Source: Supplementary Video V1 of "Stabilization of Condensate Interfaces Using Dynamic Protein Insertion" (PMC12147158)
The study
The authors make cell-free droplets (complex coacervates) from two oppositely charged polypeptides, poly(L-lysine) and poly(L-aspartic acid). They add engineered fusion proteins, made of a charged disordered Tau segment joined to a folded domain, and test how these affect the droplets.

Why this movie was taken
To image single fusion proteins by single-particle tracking PALM under inclined-sheet (HILO) illumination, focused on the top of a coacervate, where about 1.5 µm² can be followed in X/Y. The protein is mEOS3.2-GST-Tau, diluted with unlabelled GST-Tau. UV converts mEOS3.2 from green to red; single molecules are imaged in the red channel, apparently shown here in grey. The file is a screen recording of an image viewer: the header gives the frame number out of 10000, and the slider, play/pause icon and mouse cursor belong to the software. Playback may pause or jump, including backwards. Blue marks are probably tracking overlays, but are not explained. Frame interval, pixel size and scale are not given.

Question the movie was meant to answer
How do individual tagged proteins behave at the top of the coacervate over time?

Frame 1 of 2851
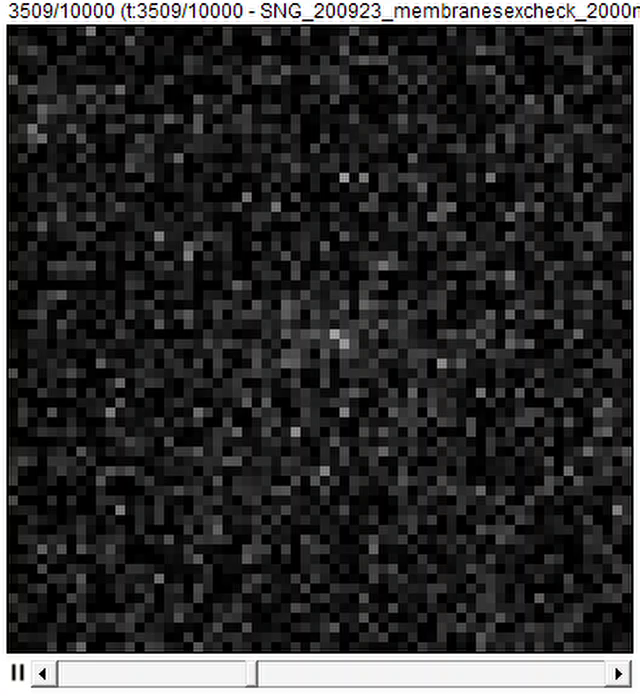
The droplet is a complex coacervate: poly(L-lysine) and poly(L-aspartic acid) bind through opposite charges, release counterions and condense into a polymer-rich liquid with no lipid membrane. GST-Tau joins a charged disordered Tau segment, which can bind these polymers, to folded GST, which probably mixes less readily with them. Such a protein could act like a surfactant and gather at the droplet surface, though it might instead dissolve in the interior or stay in the surrounding solution. GST commonly dimerizes, which could give each complex two Tau anchors.

The experiment tests how individual proteins move at the droplet's top. UV converts a sparse subset of mEOS3.2-GST-Tau, and each converted molecule should appear, move or stay put, then bleach or leave. Slow or confined motion would suggest surface binding or crowding; brief, blurred signals would suggest fast diffusion or exchange.

At this moment, 3509 frames into the acquisition, no converted molecule stands out convincingly. A faint haze near the centre, with two adjacent bright pixels, could be a dim, fast or out-of-focus molecule, but isolated pixels elsewhere are similarly bright. The apparent emptiness does not mean GST-Tau is absent, because unlabelled and unconverted proteins are invisible here.

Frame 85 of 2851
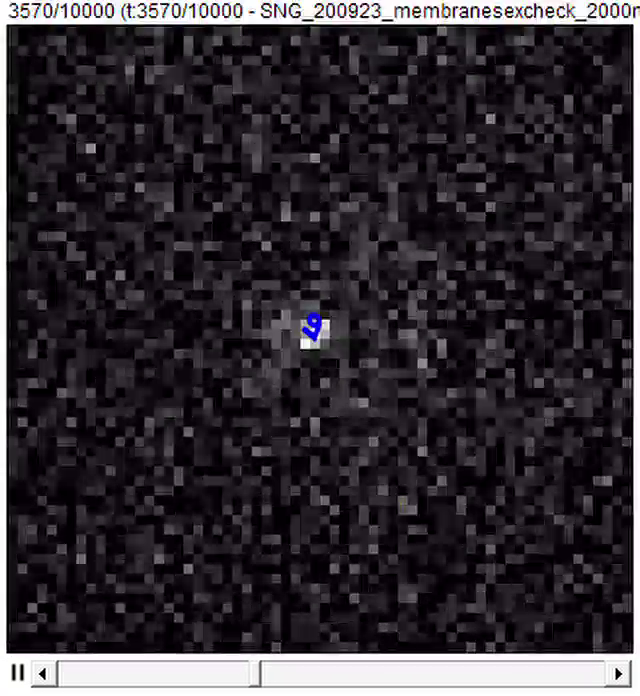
Converted mEOS3.2-GST-Tau molecules now become detectable one after another, and nearly all the clear signal comes from one small patch near the centre, probably the cap of the coacervate lying in focus. A tracked signal is there by acquisition frame 3511, and most later ones lie within about one spot width of it (the blur of a single molecule). At 3533 two signals are marked together, nearly three spot widths apart, so at least two molecules share the patch. The successive tracks could be different proteins or returning ones: in another study one mEOS3.2 gave on average about six detections with three dark gaps between them [PMC7536177].

By 3570 one molecule is the brightest so far. Its compact spot implies that it moves little during an exposure, and its short trail folds back on itself, as expected if Tau's charged contacts with the polypeptides slow a random walk. The track just before it, at 3562, instead runs to one side for nearly two spot widths, so not all the motion is folded. Such short trails cannot demonstrate confinement or separate the surface from the interior just beneath it.

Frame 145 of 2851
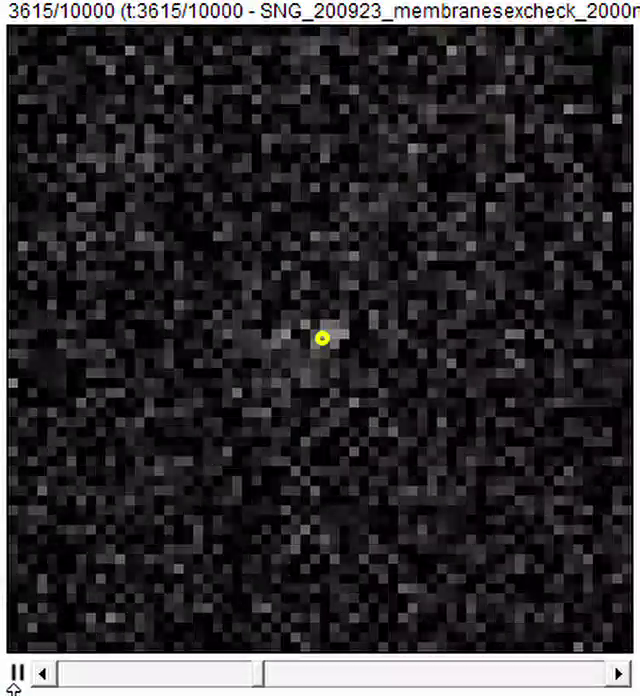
At least three mEOS3.2-GST-Tau molecules occupy the droplet cap at once. At acquisition frame 3581 three are marked: the one followed since 3570, a dim neighbour, and a bright new one. At 3584 two bright, compact spots sit nearly three spot widths apart, each with its own mark, and one blinking fluorophore could not produce both. The molecule followed from 3570 to 3581 dims on the way while its trail keeps folding over less than two spot widths. Its motion therefore stays local over at least eleven acquisition frames, as expected if Tau repeatedly binds and releases the charged polypeptides.

The bright newcomer stays within about half a spot width from 3581 to 3588, where it is still bright but no longer marked, and it is gone by 3591. It was lost without drifting away, so bleaching or a dark state seems likelier than sideways escape, though a step out of focus or release is possible. Later tracks, up to 3615, are dim and very short, yet start in the same central patch. They could be new molecules or returning blinkers, and the small in-focus cap would favour detection there, so surface anchoring remains unproven.

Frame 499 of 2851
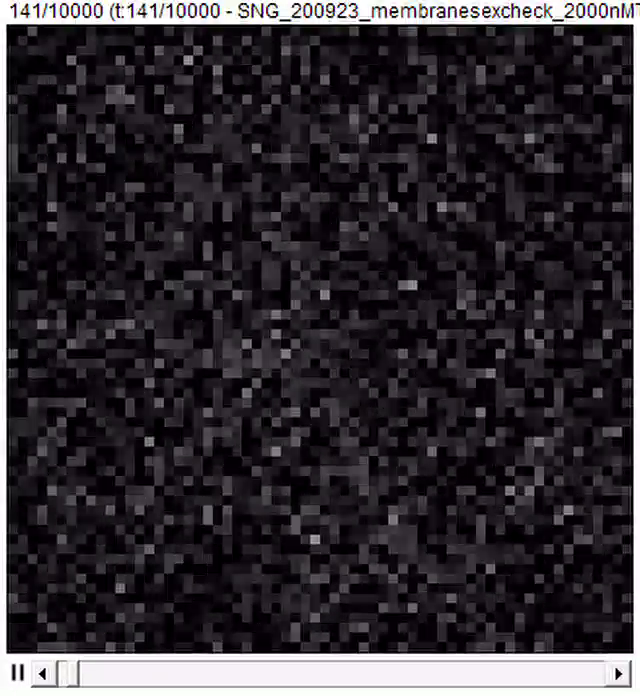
Single mEOS3.2-GST-Tau molecules keep appearing near the centre of the droplet cap, both before and after the viewer jumps back to the start of the acquisition. Before the jump one molecule is followed from 3621 to 3629 about three spot widths to one side of the usual patch, bright and moving within one to two spot widths. Further brief signals return to the patch itself up to 3671, with two marked together at 3668. The viewer then pauses at 3674 on two or three dim, spread-out patches, probably moving or out-of-focus protein.

After the jump the very first acquisition frame, also held on screen, already contains one compact, bright, tracked molecule. Some red mEOS3.2 therefore exists from the start, so the early frames are not free of converted protein. Visits are sparser here than around 3600: two molecules about two spot widths apart at 33, a dim tracked one at 67, a brighter one shortly after 80, and a weak mark between 104 and 115. Several of these fall within a spot width of one another, as a returning blinker or repeated arrivals could both produce. From 115 to 141 nothing convincing appears, which says little about the unlabelled and unconverted protein.

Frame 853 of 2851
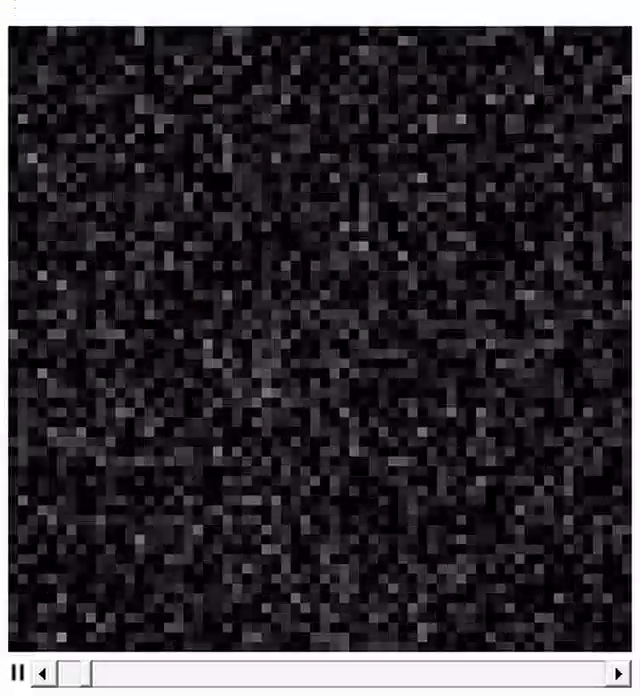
Isolated converted mEOS3.2-GST-Tau molecules light up at the droplet cap, and one of them now holds its place. A compact molecule is tracked from acquisition frame 180 to 183 with only a short tail, then is lost by 186. A bright, broad untracked signal at 237 lies several spot widths away, and between 255 and 266 another molecule leaves a winding trail nearly two spot widths long, so some protein does travel.

At 322 two molecules are marked together about three spot widths apart, so they cannot be one blinking fluorophore. The lower-mobility one stays under the same mark for about eleven acquisition frames, its folded trail growing to little more than one spot width. A differently marked signal then continues from the same place from 336 and shifts sideways by up to two spot widths before it is gone by about 343. If that is the same protein, it was held and then moved off, as expected if Tau's many weak charged contacts with the polypeptides broke and reformed elsewhere; a second protein arriving is also possible. After a short tracked visit at 367 only weak haze remains, so most visits are still brief.

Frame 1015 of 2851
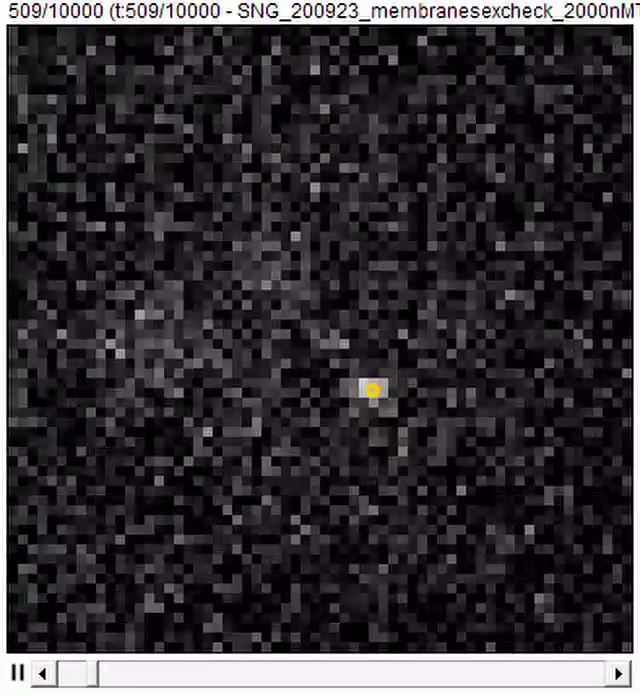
Conversion of mEOS3.2-GST-Tau is sparse here, with long gaps between brief visits. Nothing convincing appears from about acquisition frame 371 to 435; two dim tracked signals follow at 439 and 450, close together, and then one bright tracked molecule at 475, several spot widths away. The light at 475 spreads over about one and a half times the width of the sharpest molecules, so it was probably moving during the exposure or lying out of focus. It is gone by the next sample.

By 509 another converted molecule appears, bright and compact. It must have stayed nearly still during the exposure, as expected if Tau's charged segment is held by the polypeptides. With no visible trail yet, its path and diffusion rate remain unknown. A broad, dim haze also lies six to eight spot widths to one side. It is probably one or more converted proteins moving fast or lying out of focus. Mobile and slow GST-Tau may therefore coexist, but a single frame cannot separate speed from depth.

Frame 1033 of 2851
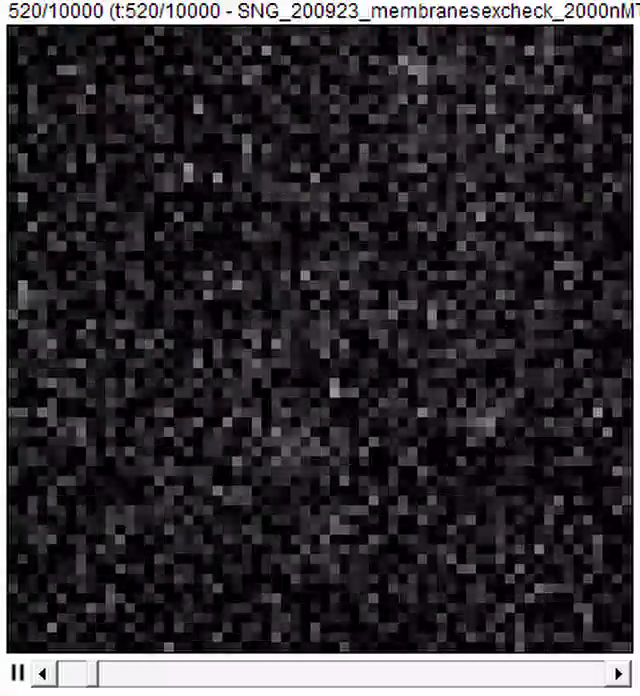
At least two converted mEOS3.2-GST-Tau molecules share the droplet cap for a moment, then both disappear within a few acquisition frames. Between 509 and 516 (the counter is hidden), one molecule carries a folded trail of several short steps spanning roughly three pixels, while an untracked bright spot lies about 17 pixels away. That spot is only about three pixels from the molecule at 509, so it may be the same protein after a small displacement, though a lost track or a new molecule is possible. The tracked molecule's turning path fits slow diffusion with Tau repeatedly gripping and releasing the polypeptides, but it is too short to show confinement.

By 516 neither is visible, and at 520 only faint, uncertain patches remain. Bleaching, blinking or movement out of focus could each explain this, so the short visibility does not measure how long GST-Tau stays bound. The tracked molecule lies near the edge of the haze seen at 509, so some of that haze may have been this protein, moving faster or out of focus.

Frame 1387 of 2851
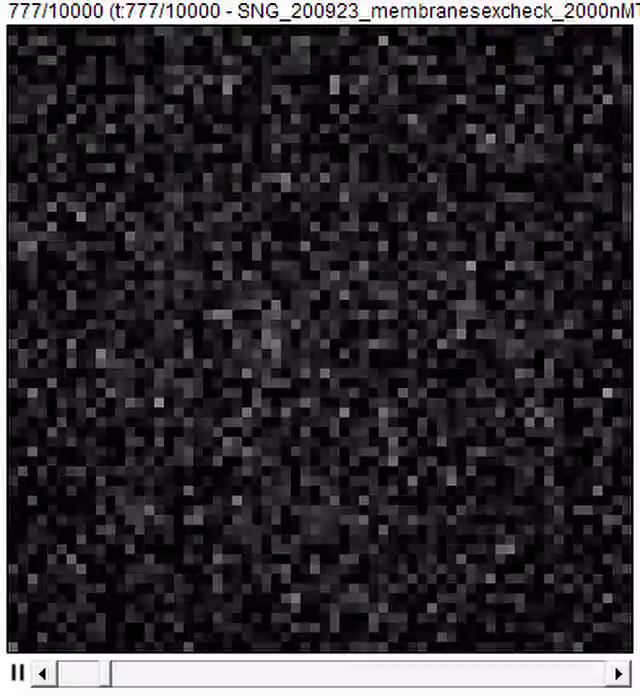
One mEOS3.2-GST-Tau molecule is now held in place for at least 14 acquisition frames, among the longest continuous tracks so far. It is tracked under one mark from acquisition frame 628 to 642. Its bright, compact spot stays within about half a spot width, while its trail adds short spokes that keep returning to the same small area. This fits Tau's many weak charged contacts with the polypeptides trapping the protein locally, although localization error could make part of the jitter. By 646 it is gone and a dim molecule is marked about three spot widths away, with a bright one nearly at that new position at 654.

Other proteins visit before and after. Between 611 and 618 one spot barely moves although its mark changes at each sample, so a track can break while a protein stays put, and track length then underestimates how long it was followed. From 740 to 750 a molecule again remains within about half a spot width under changing marks, joined at 750 by a second one more than three spot widths away. Between these visits, around 660 to 700 and again from 754 to 777, only weak, broad haze remains, perhaps mobile or out-of-focus protein.

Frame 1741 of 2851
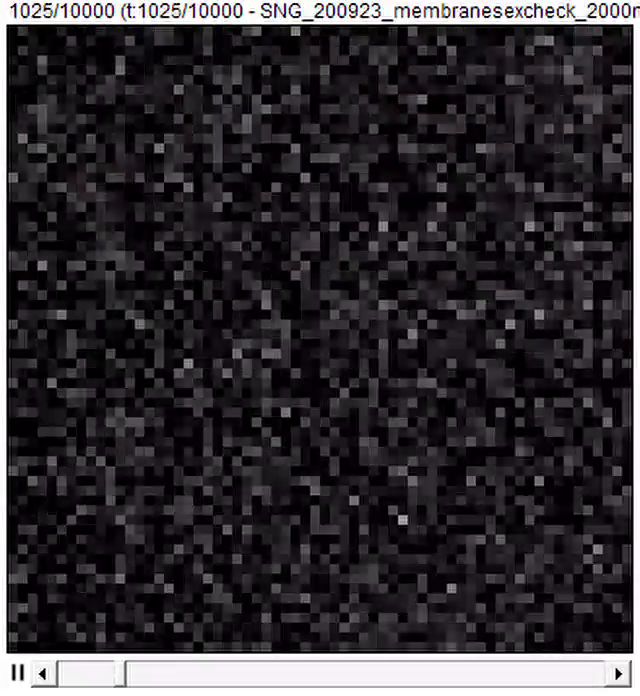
The droplet cap enters its busiest stretch since the jump, with converted mEOS3.2-GST-Tau seen in most samples from about acquisition frame 879 to 945. Nearly all these signals lie within about one spot width of one place, under many different track marks. Either several proteins visit in turn, or a few blinking molecules hardly move and are picked up again as new tracks. Reported mEOS3.2 blinking, with about three dark gaps per molecule, makes the second reading plausible [PMC7536177]. At 903 a second, dimmer molecule is marked more than four spot widths away, so at least two are present then.

Close by, another molecule is followed from 973 to 983 under one mark, its turning trail covering about one spot width. Such local, folded motion fits Tau repeatedly gripping the polypeptides, while the small focal cap also favours detection near here. The behaviour is not uniform: earlier, bright signals at 780 and 784 lie more than two spot widths apart, and at 1014 a molecule tracked since 1010 gains one long step of about two spot widths, towards a second faint spot. That step may be a real jump or two proteins linked by mistake. By 1025 no molecule is visible, through bleaching, a dark state or departure.

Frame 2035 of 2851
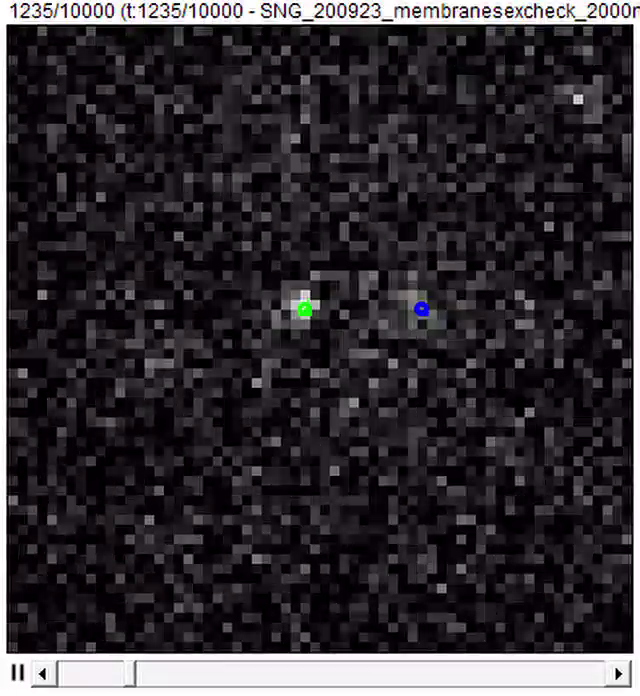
Converted mEOS3.2-GST-Tau visits the droplet cap sparsely, then settles at one place. Single tracked molecules appear at acquisition frames 1051, 1088 and 1092. The one at 1088 has a trail approaching one spot width, and nothing convincing follows until about 1150. At 1169 two molecules are marked together more than five spot widths apart, so the in-focus region holds more than one protein, and a brief single one is tracked near 1198.

From 1219 signal persists at one position: a mark is present there to 1225, and a bright, compact spot under a new mark continues to 1235 with almost no displacement. If both are one protein, it has been held for about 16 acquisition frames, as expected from Tau's contacts with the polypeptides; a second protein taking its place cannot be excluded. A bright neighbour lies within three spot widths shortly before 1232. At 1235 a dim, spread-out neighbour is tracked more than four spot widths away, and its trail is no longer than the bright molecule's. Its blur may therefore reflect depth, perhaps just below the surface, more than speed, which weakens my earlier use of such contrasts as support for separate slow and mobile pools. These trails are too short to give a diffusion rate.

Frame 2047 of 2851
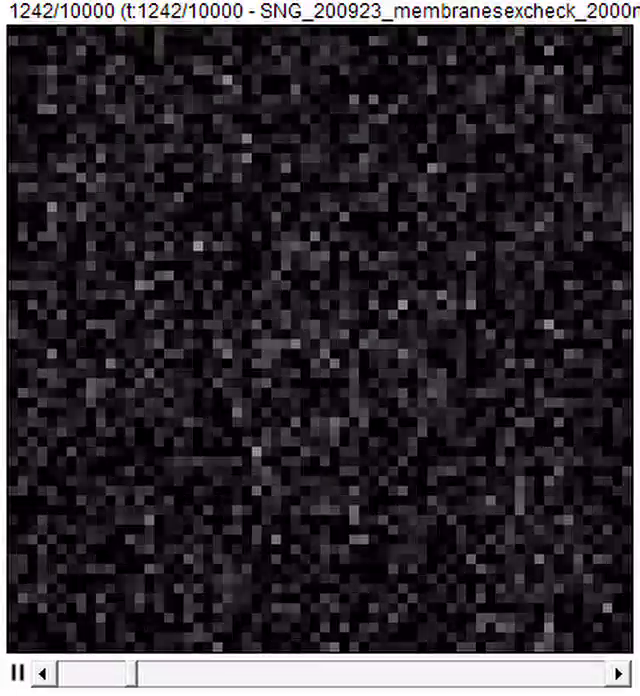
One converted mEOS3.2-GST-Tau molecule stays put at the droplet cap while its dimmer neighbours come and go. The bright protein seen at acquisition frame 1235 is still there at 1239, under the same track mark, with its path folded into about a pixel and no clear net displacement. This fits Tau's multiple charged contacts with the polypeptides holding it in place, though a few frames cannot show lasting confinement.

The dim molecule at 1235 is gone by 1239, when another dim signal is tracked about 12 pixels from the bright one, under a different mark. That is probably another protein, although the first could have moved roughly 15 pixels and been given a new track.

By 1242 no convincing molecule remains. The bright protein vanished within three acquisition frames after hardly moving, so bleaching or a dark state seems likelier than gradual sideways diffusion, but release or movement out of focus remains possible.

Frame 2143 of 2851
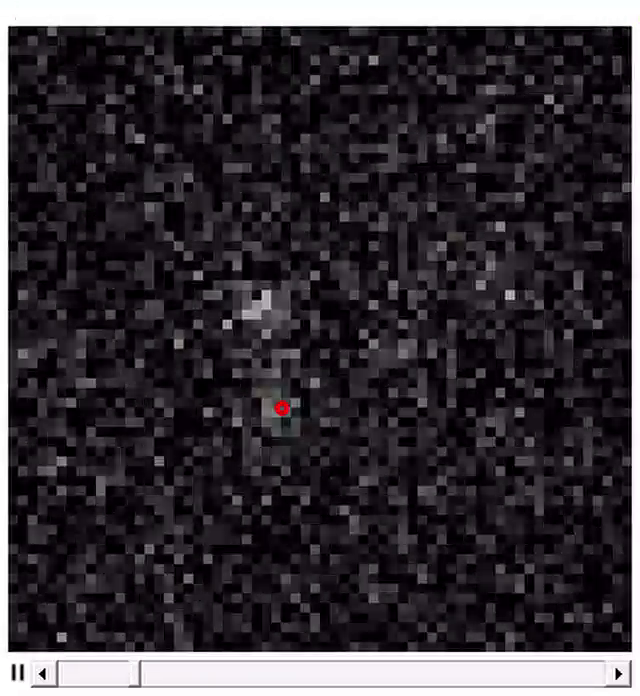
Single mEOS3.2-GST-Tau molecules keep making brief appearances at the droplet cap. At acquisition frame 1252 one is tracked with no visible trail, while dim signal about six spot widths away hints at another, out of focus or moving quickly. By 1259 the first is gone and a dim signal close to the other place carries its own mark, so that one probably was a converted protein. Faint, spread-out patches remain nearby up to 1266. Nothing convincing appears from 1269 to 1299.

In the current frame, whose counter is hidden, two signals sit more than four spot widths apart, probably two molecules. The brighter one is untracked and lies close to the signals at 1252 to 1266, which could reflect a returning blinker, continued exchange, or simply a well-focused part of the cap. The dimmer one is tracked but shows no path yet. If the overlay keeps only signals linked across several exposures, the tracks would favour slow, persistent proteins and undercount fast or fleeting ones.

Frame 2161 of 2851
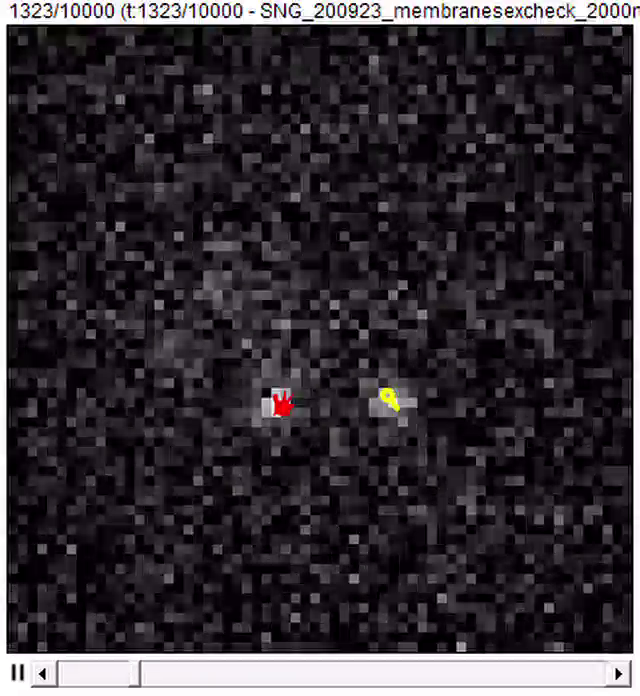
One mEOS3.2-GST-Tau molecule is held almost in place at the droplet cap, in a track that rivals the one from 628 to 642. The dim tracked signal in the previous frame brightens almost at once and is still followed under the same mark at acquisition frame 1323, roughly 15 acquisition frames after it appeared. Its path sends out short steps of less than a spot width that fold back on themselves, with little net displacement. This strengthens the case for local trapping, probably by Tau's many weak charged contacts with the polypeptides, though localization error could produce much of that jitter. Its signal falls by about half at 1319 and partly recovers by 1323, so brief dark periods or small movements in depth are likely, and dimness alone is a poor guide to mobility.

The untracked neighbour is gone by the next sample, where a faint signal is tracked about three spot widths away; it could be the same protein moving faster or another one, and is lost by 1315. At 1323 a second molecule appears nearly five spot widths from the persistent one, with a short trail.

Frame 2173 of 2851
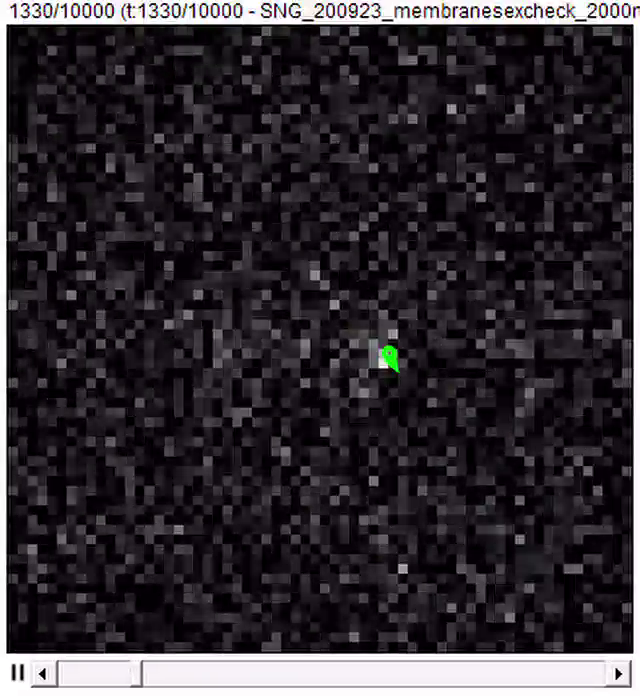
The long-lived mEOS3.2-GST-Tau molecule stays in its small territory until it is lost. At acquisition frame 1327 it is still tracked about where it was at 1323, its path one more short, folded step richer, but dimmer; by 1330 it is gone. It was therefore followed for about 20 acquisition frames without escaping, which favours holding by Tau's weak charged contacts over free diffusion. Single-fluorophore bleaching is abrupt, so the dimming could reflect blinking within the exposure or a shift in depth, and release is not excluded.

The second molecule at 1323 is no longer seen at its position by 1327. A brighter, compact molecule sits about two spot widths away with a new track mark and no trail, so it is probably a newly converted protein, or the same one after a jump that broke its track. By 1330 it is weaker but has moved little, with a trail folded within about one spot width, again local motion too brief to prove confinement.

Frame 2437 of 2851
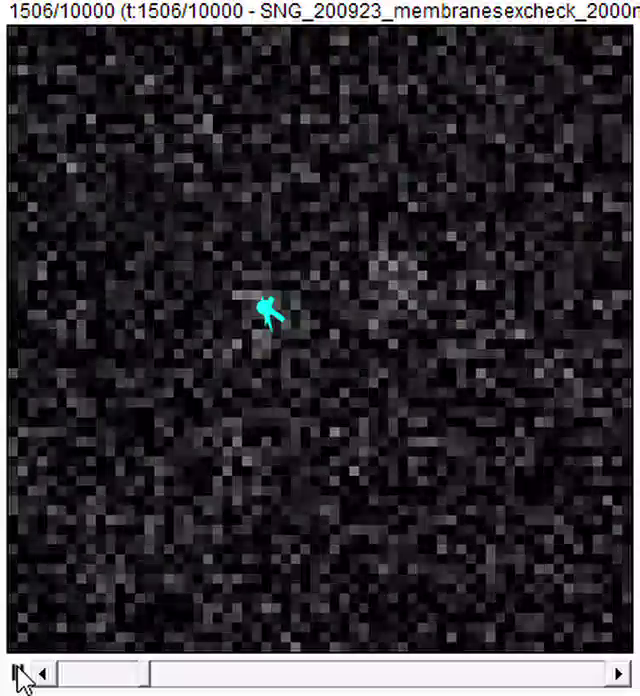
A bright mEOS3.2-GST-Tau signal has been held at one side of the droplet cap since acquisition frame 1496. It is tracked under one mark to 1506, its trail sending short spokes out and back within about one and a half spot widths, as expected if Tau's charged contacts keep breaking and reforming. From 1496 to 1502 it is among the brightest signals in the recording and its light spreads over about one and a half times the usual width. It may be slightly out of focus, or more than one emitter may contribute. By 1506 it is much dimmer, so localization error probably lengthens some spokes, and a broad, untracked haze lies about five spot widths away.

The visits before it are brief. The molecule seen at 1330 is still marked at 1333, and about seven frames later a weaker one is marked within a spot width of where the long-lived protein disappeared, perhaps that molecule returning from a dark state. A single one is marked at 1380 and a bright one at 1398. Between about 1461 and 1479 several signals recur near the centre, with two bright molecules nearly three spot widths apart shortly before 1479. The viewer was paused at 1492, so the emptiness shown there is a single exposure.

